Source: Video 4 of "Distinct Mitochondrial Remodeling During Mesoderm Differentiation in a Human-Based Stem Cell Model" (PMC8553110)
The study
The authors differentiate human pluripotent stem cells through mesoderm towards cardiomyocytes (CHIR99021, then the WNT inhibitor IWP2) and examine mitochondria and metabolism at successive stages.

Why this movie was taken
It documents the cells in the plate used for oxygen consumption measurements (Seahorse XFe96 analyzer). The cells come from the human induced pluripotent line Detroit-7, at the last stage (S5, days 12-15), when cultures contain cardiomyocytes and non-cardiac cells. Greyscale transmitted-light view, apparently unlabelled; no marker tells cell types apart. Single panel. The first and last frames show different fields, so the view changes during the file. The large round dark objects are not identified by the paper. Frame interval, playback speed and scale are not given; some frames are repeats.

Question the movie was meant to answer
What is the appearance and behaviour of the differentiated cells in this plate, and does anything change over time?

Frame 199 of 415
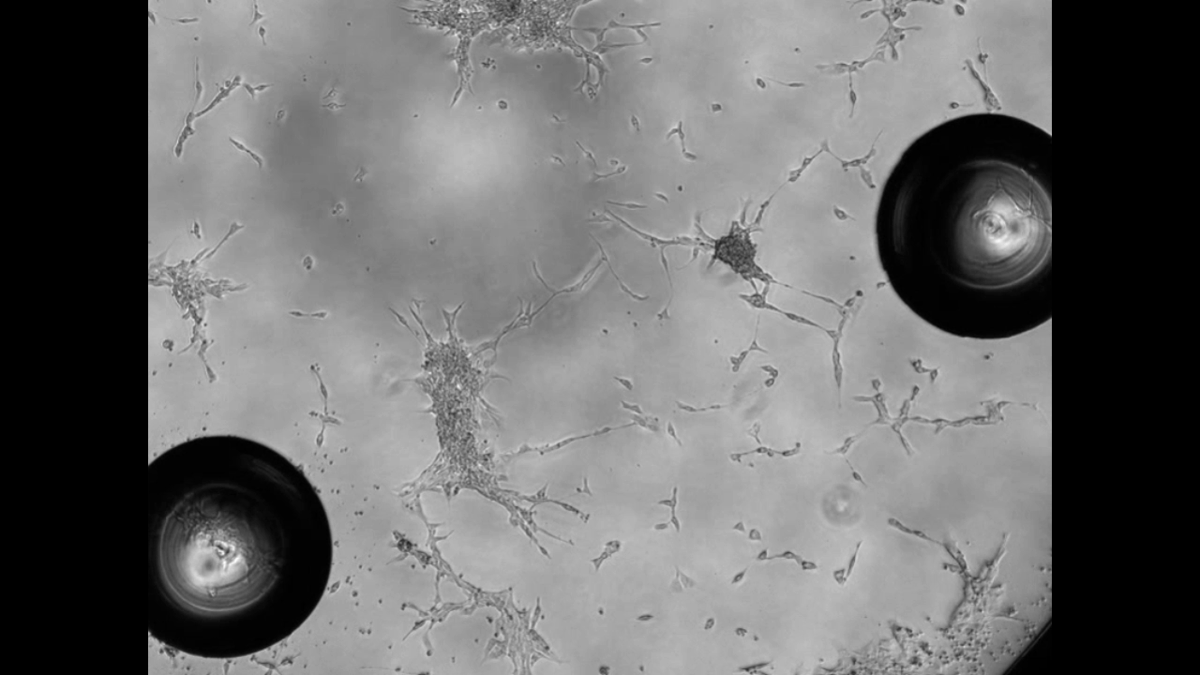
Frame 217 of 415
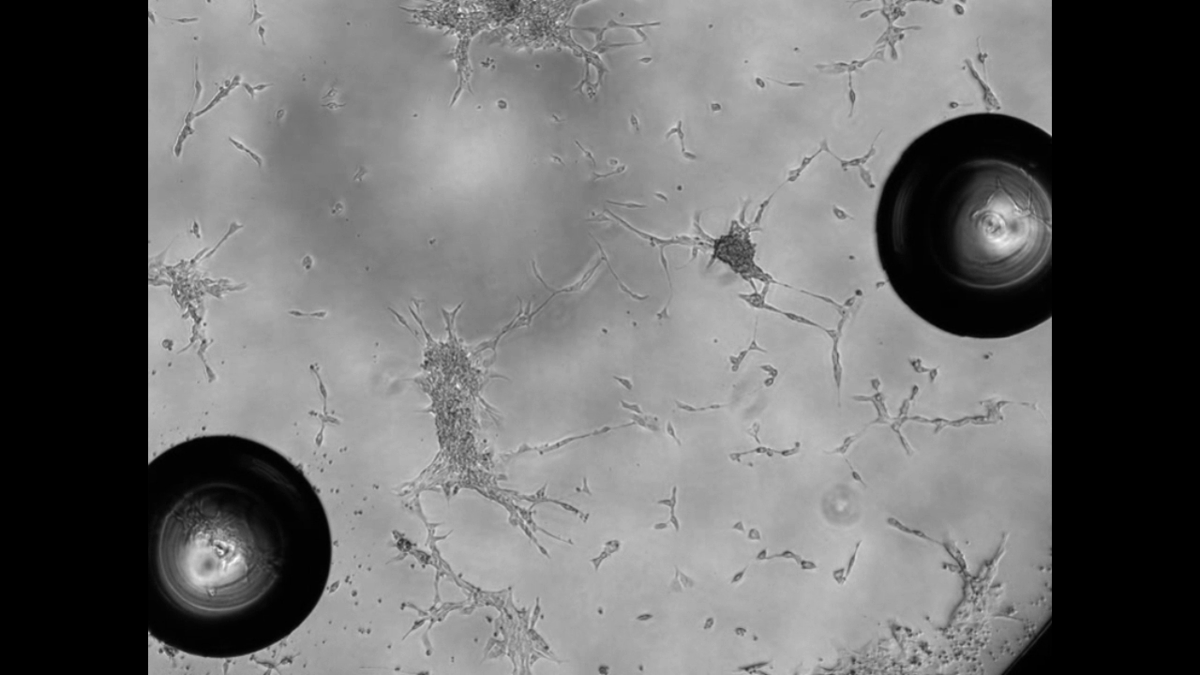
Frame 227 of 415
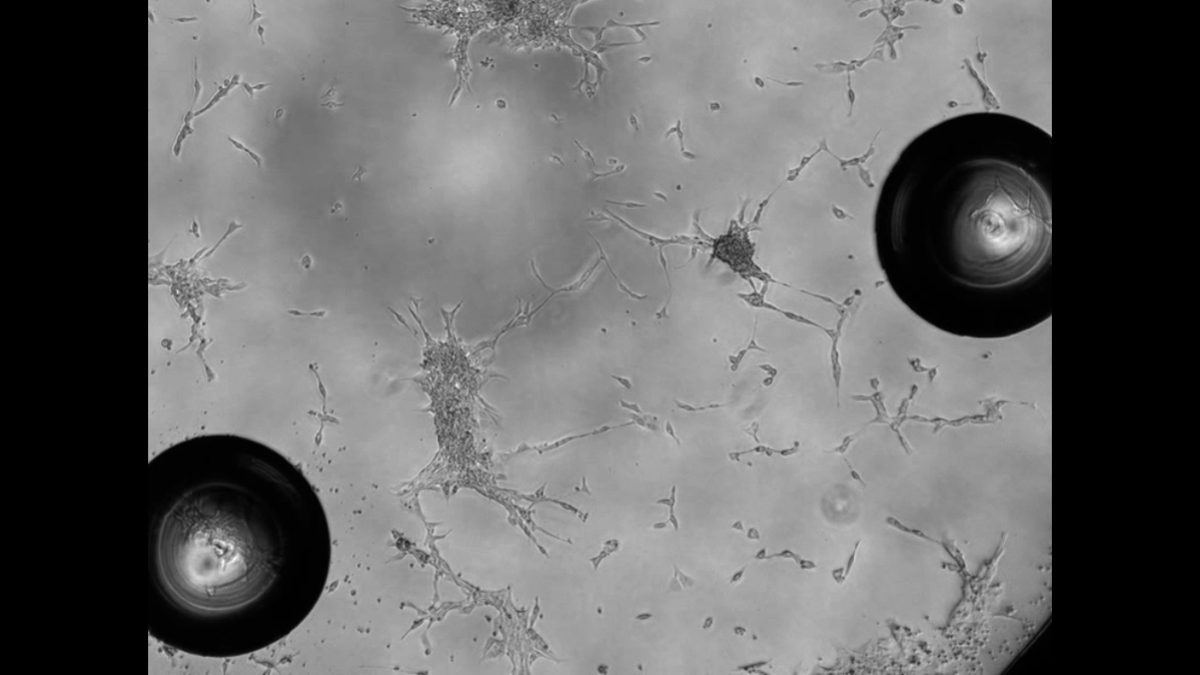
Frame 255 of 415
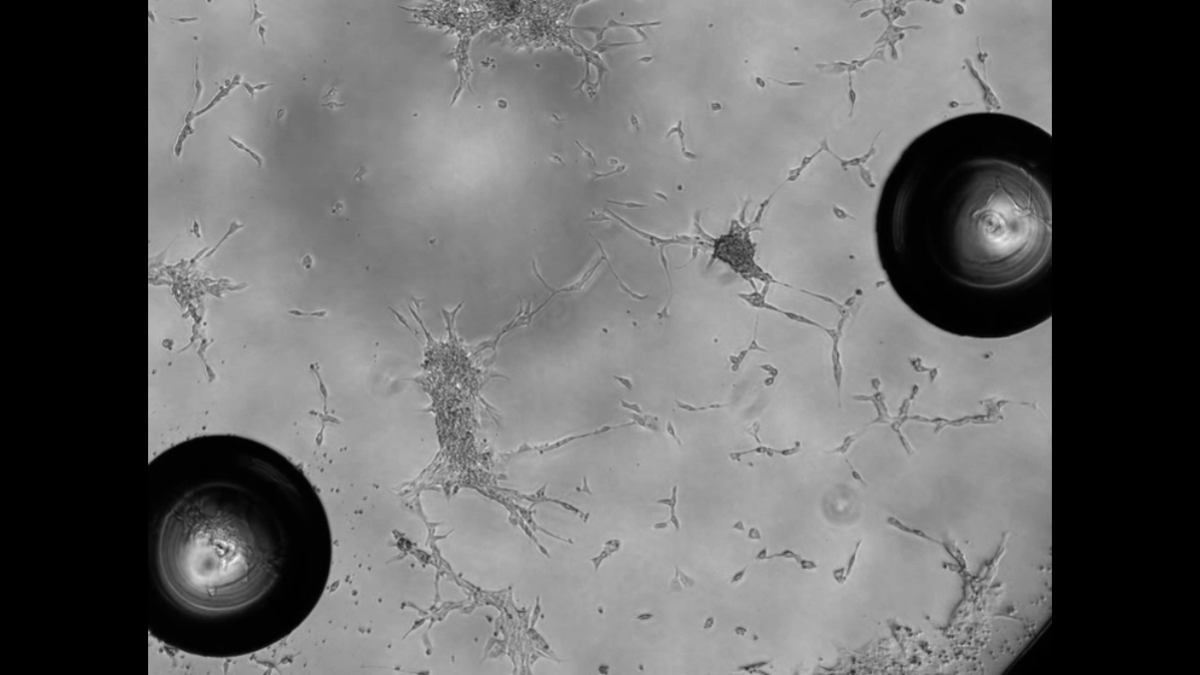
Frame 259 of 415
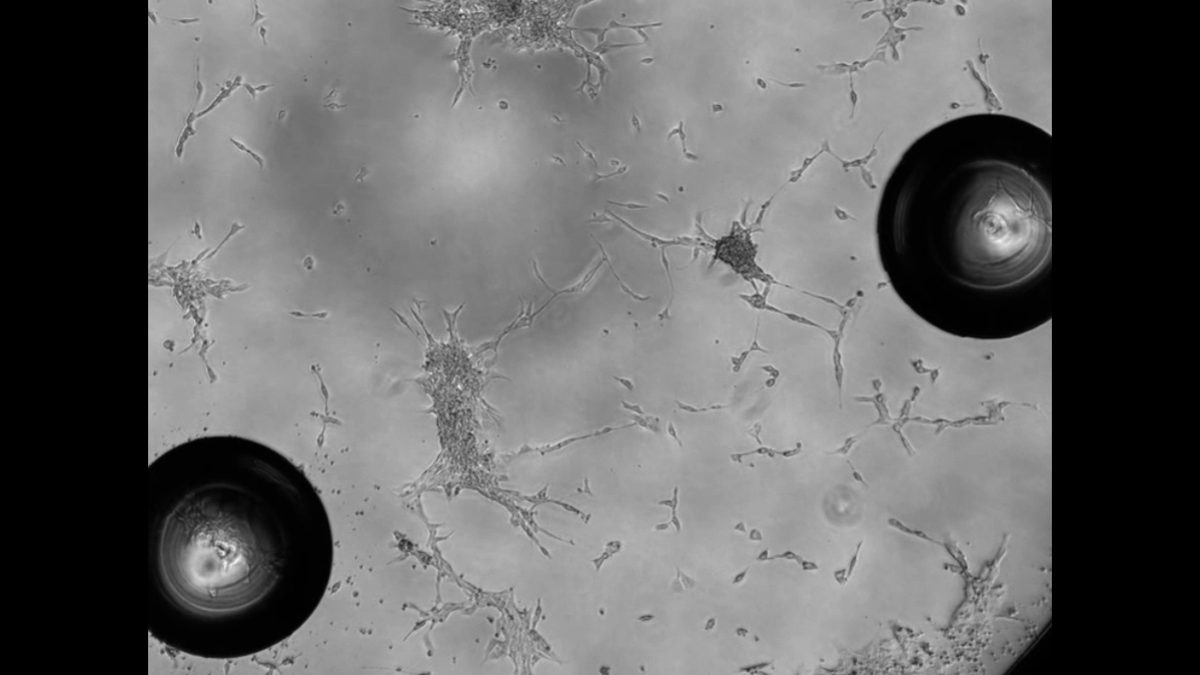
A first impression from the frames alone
The knot follows the island at a nearly constant lag even as the beat interval changes. From the notes, the island shortens at about 219, 248, 281 and 309 and the knot at 227, 259, 292 and 319, so the lag is 8, 11, 11 and about 10 frames. The island's intervals (29, 33, 28) and the knot's (32, 33, 27) tend to rise and fall together. Two unlinked pacemakers would have to share this variation by chance, so the notes' open question now leans towards phase locking. The lag is about a third of a cycle, long for ordinary gap-junction conduction over so short a path. Inference: slow electrotonic conduction through thin non-cardiac cells, a mechanical or diffusible link, or a shared driver outside the view. The limits are few cycles, a refresh of about three frames, and last onsets read while the plate was moving.

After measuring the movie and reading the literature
Heart-cell clumps briefly beat in step, then drift
Two clumps of lab-grown heart cells beat with a nearly fixed delay for four beats, but the same steady delay to a third clump broke down when it could be followed longer, so the short match does not show that the two clumps are linked.

In the second well, several cell islands contract spontaneously. The first reader noticed that a compact knot follows an elongated island by a nearly constant delay and leaned towards phase locking. The test that would decide this, following the pair for many beats or cutting the chain, cannot be run: the island leaves the view after four shared beats.

The timing is right. Registered area strain puts the island's contractions at 219, 248, 281 and 309 and the knot's at 227, 259, 292 and 319: delays of 8, 11, 11 and 10 frames in 4 of 4 beats, each uncertain by 3 to 4 frames because pixels refresh irregularly. The shared variation of intervals rests on three pairs (r = 0.76); independent simulated clocks reach 0.8 in 20 to 28% of runs, and an uneven playback clock could add to it.

Does a steady lag over four beats mean a link? The two mean periods are 30.0 and 30.7 frames, so unlinked clocks would drift only about two frames. In simulation a lag range within 3 frames occurs in 4 to 32% of runs, depending on beat variability.

The large cluster above the island serves as a control, because it stays visible with the knot. It beat with the island in the first three of four beats, then at 302 while the island stayed relaxed until 309. The knot's lag to it was 10, 8, 11, 11, then 17, 23 and 30 frames. A four-beat window with a range of 3 frames was thus followed by windows of 9, 12 and 19. The knot also beat at 393 when that cluster did not.

Some measurements go the other way. At 319 the knot kept its lag to the island, not to the upper cluster. Seven of 12 cluster pairs keep their lag within 5 frames over 3 to 4 beats, and the upper cluster and its neighbour coincide in 3 of 3. Similar periods would favour this, but local coupling would too.

My reading, about 60% likely, is similar pacemakers that are independent or only weakly or briefly coupled across this gap. Seen: the lags, the break with the third cluster, and no continuous bridge in the still image. Inferred: that drift applies to the island and knot. No mechanism was tested, and coupling of this pair is not excluded.

The passages and figures examined in the source paper show no beat timing between clusters. Local rather than global synchrony among clusters (PMC13405318) and loss of synchrony through fibroblast links (PMC3123623) are already described. Little is left as new.

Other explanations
1. Real island-to-knot coupling by slow conduction through thin cells: about 15%. For: 4 of 4 lags at 8 to 11 frames; the knot followed the island rather than top at 309/319. Against: no continuous bridge seen; a third of a cycle is far longer than the 0.7 to 11 ms through one or two fibroblasts (PMC3123623), assuming ordinary beat rates (frame interval unknown).
2. Local or intermittent coupling of subgroups that include the knot: about 20%. For: top-star 3 of 3 coincident; upper-left cluster and small knot within 3 frames in 3 beats; knot within 4 to 5 frames of steady lag to both. Against: only 3 beats each; knot-top and island-top broke.
3. Shared mechanical or diffusible driver of the whole well: about 5%. For: late intervals of several clusters lengthen to 33 to 38. Against: different phases, and top stopped after 363 while the knot went on.
4. Uneven playback clock: contributes to covariation. Refresh spacing is 1 to 6 frames. It cannot make the knot and top drift apart.
5. Motion or focus artefact: unlikely for onsets; contractions are confined to clusters in difference maps. The strain at moving frames 309 to 332 is less certain.

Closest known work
Nearest: PMC13405318 (opened in passages): video analysis of cardiomyocyte clusters; not globally synchronized but in local subgroups, nearer pairs more often synchronous. Same: mixed timing among clusters in one field. Differs: dense clusters, threshold on peak-time offset. Left as new here: only an anecdotal lag of a third of a cycle held for 4 beats, cause unknown.
PMC3123623 (opened in passages): cardiomyocytes linked by fibroblasts synchronize with 0.7 to 11 ms delays and sometimes lose and regain synchrony. Differs: built links, electrical recording, far shorter delay.
PMC8178324 (abstract only): contact within clusters synchronizes beat intervals; not across gaps.
PMC8313529 (abstract only): mechanical communication between spheroids; different geometry.

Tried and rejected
- Raw pixel change per region: dominated by plate jolts; replaced by affine strain.
- First boxes in the 298-frame scene missed top and knot centres; redone.
- An earlier island beat near 185 to 199: simulated overexposure detects known contractions (221, 250, 282), but the real trace is ambiguous, so not counted. That leaves untested whether the island preceded the knot beat at 199.
- TRknot registration failed in the frame-331 reference; redone with frame 334.
- A large-knot beat near 319 is ambiguous (-0.3 to -0.8%), not counted.
- Difference map 311 minus 298 was spoiled by plate motion.

